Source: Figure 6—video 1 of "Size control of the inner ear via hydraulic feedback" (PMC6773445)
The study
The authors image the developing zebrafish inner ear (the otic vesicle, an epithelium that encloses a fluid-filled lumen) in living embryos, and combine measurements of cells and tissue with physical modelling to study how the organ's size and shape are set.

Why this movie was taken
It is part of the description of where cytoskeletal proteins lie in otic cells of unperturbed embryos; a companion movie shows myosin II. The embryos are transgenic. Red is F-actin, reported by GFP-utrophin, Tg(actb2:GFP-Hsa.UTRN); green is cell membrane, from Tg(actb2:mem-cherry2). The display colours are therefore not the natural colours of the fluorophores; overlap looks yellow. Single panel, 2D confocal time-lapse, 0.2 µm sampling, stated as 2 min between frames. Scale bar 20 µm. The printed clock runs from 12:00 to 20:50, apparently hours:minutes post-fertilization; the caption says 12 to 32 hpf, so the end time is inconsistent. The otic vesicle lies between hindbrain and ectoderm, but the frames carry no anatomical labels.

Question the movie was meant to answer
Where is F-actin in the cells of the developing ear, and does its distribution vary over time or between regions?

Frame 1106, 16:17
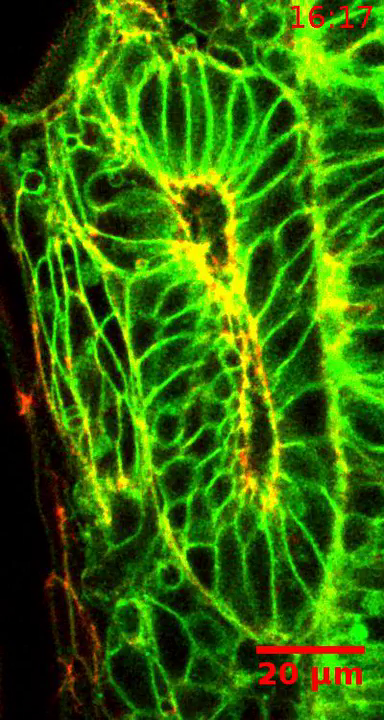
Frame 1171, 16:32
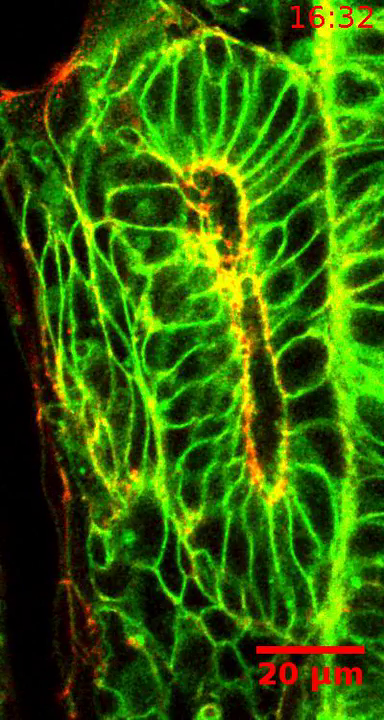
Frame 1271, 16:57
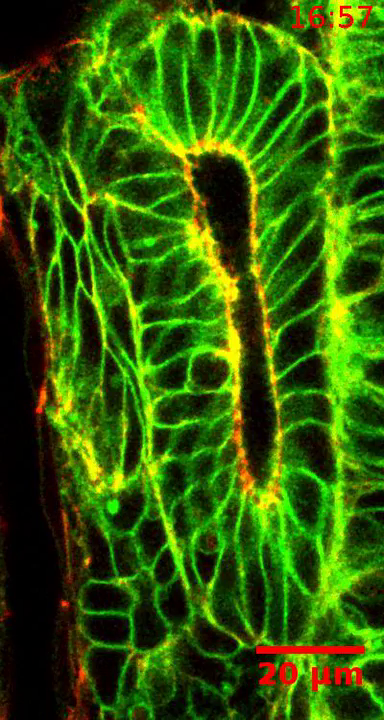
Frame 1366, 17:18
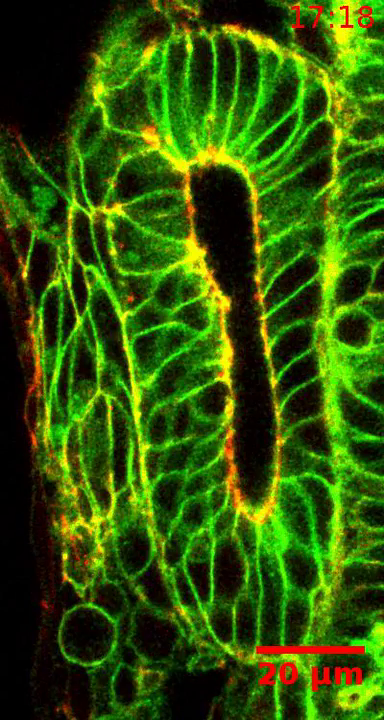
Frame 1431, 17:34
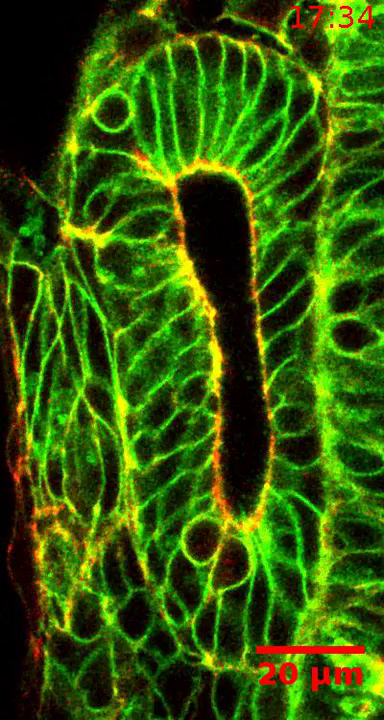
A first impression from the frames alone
An F-actin-rich seam runs outward from the lumen corner, through the wall, toward the outer tissue. Seen: from about 16:17 to 17:48 an oblique utrophin-positive line or chain of foci leaves the upper lateral lumen corner and runs toward the outer margin. It is clearest at 16:57-17:34. Most other lateral faces are weak, so a bright line crossing the wall is unusual. Inference: it may be a side branch of the original apical seam that has not opened, a supracellular cable at the boundary between polar and lateral cells, or a remnant connection toward the covering ectoderm. The notes mention foci here but do not explain them. An apical sheet cut obliquely is the main alternative.

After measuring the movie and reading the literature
Actin seam off the early ear cavity
In one zebrafish embryo whose ear cavity was just opening, an actin-rich line ran from one corner of the cavity into the wall and shortened over about fifty minutes; it may be the short-lived strand of cavity-facing membrane already described in the nerve-forming corner of the ear.

Not tested, and not testable here: polarity markers, neighbouring z-planes and cell-fate labels. What follows about apical identity and mechanism is inference.

In the one F-actin movie, as the otic lumen opens, an actin-rich line leaves its upper lateral corner and crosses part of the wall between the polar cells and the lateral cells. It can be traced from about 16:02-16:17, is clearest from 16:57 to 17:40, and is no longer separate by about 17:55. No field jump occurs in that time, although slow focal drift remains possible. The first reader's observation is confirmed.

Between frames 1401 and 1499 its red signal exceeds the other three lumen corners in all kept frames, 2.3-fold over the mirror corner but only 1.3-fold over the lower two. Its red/green ratio, 0.81-0.86, exceeds the polar fan, the medial side and the adjacent lateral sector in 25 of 25 kept frames. It exceeds two farther lateral sectors in only 17 and 15 of 25. The line is therefore locally distinct, not uniquely apical in colour. A hand-seeded track shows its bright focus coming about 9 um nearer the lumen between frames 1261 and 1477, about 50 minutes. An unseeded tracker found no trend, and lumen growth toward the focus could contribute.

A myosin II movie from another embryo shows a spur at the corresponding corner, with rounded cells beside it, though the numerical scan separates it only from the mirror corner and it lasts later. A membrane movie shows only converging membranes. Two later cytochalasin movies show no clear upper lateral spur. The repeat is thus one clear case of two early movies.

The leading explanation is a side branch of the apical surface that has not yet opened. Oblique sectioning of an apical sheet is the main rival and keeps about one chance in five. A cable or ectoderm remnant is less likely.

The source text describes only an apical band, but Figure 6E and 6F show the seam and spur without comment. Figure 6 supplement 1 covers later stages and labels anterior at the top.

The nearest known result is Hoijman 2017 (PMC5476427): a transitory Pard3 scaffold running from the lumen to the periphery in the anterolateral corner. I read its passages but could not see its figures. If the two are the same, only the actin and myosin content and the approach of the focus, each in one embryo, are additional. A z-stack with Pard3, actin and neurog1 labels would decide.

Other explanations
1. Obliquely cut curved apical roof, or slow focal drift through an apical sheet, about 0.22. For: single plane, and far lateral sectors with similar ratio; drift could also move the focus. Against: thin line, near-steady focus track without field jump, narrow spur in a second embryo. Needs z-stacks; cannot be run.

2. Supracellular actomyosin cable at the polar/lateral boundary, about 0.08. For: position and myosin. Against: shortening toward the rim while the cell boundary remains. Needs junction and polarity markers; cannot be run.

3. Remnant link to the ectoderm, about 0.03. For: early line points outward. Against: red at 11 um is mostly near the medial level (exception 169 and 147 in frames 1341-1440), and no continuous bright link is seen. The exception weakens this rejection.

4. Constricted tips of ingressing or delaminating neuroblasts: compatible with the leading view, not distinguishable without labels. PMC10651105 describes apical thinning at 24-36 hpf, later than this.

5. Display artefact or simple membrane overlap, about 0.02: low saturation, ratio change and recurrence argue against.

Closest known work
PMC5476427 (Hoijman 2017), opened, passages read; its figures and videos could not be viewed. Same: zebrafish otic vesicle, overlapping stages, transitory strand from lumen to periphery at one lateral corner, with mitoses next to it, and delayed anterior folding. Differs: Pard3-GFP marker; F-actin is reported there as a separate layer in front of the placode. What is left as new: F-actin (1 embryo) and myosin II (1 embryo) on such a strand, and a focus that nears the lumen over about 50 min (1 embryo). I did not find these in the passages returned, which is not a search of the whole paper.

PMC10651105, opened: apical thinning and Pard3 relocation in delaminating neuroblasts, 24-36 hpf; single cells and later.

PMC6773445, the source, opened: pictured, not described.

Hoijman 2015 was only seen in a reference list and was not read.

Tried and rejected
The first kymograph had bad masks before about frame 1245 and chose the lateral wall patch in early bins; discarded. The unseeded focus tracker failed; the seeded one follows the focus in the overlay until about frame 1493. The red/green contrast, first compared only with the medial side, was widened to five sectors and weakened: two lateral sectors are about as red. My earlier statement that the colour ratio alone identifies an apical interface is withdrawn. The myosin corner scan is inconclusive. Two cytochalasin movies were opened and give no clear repeat.

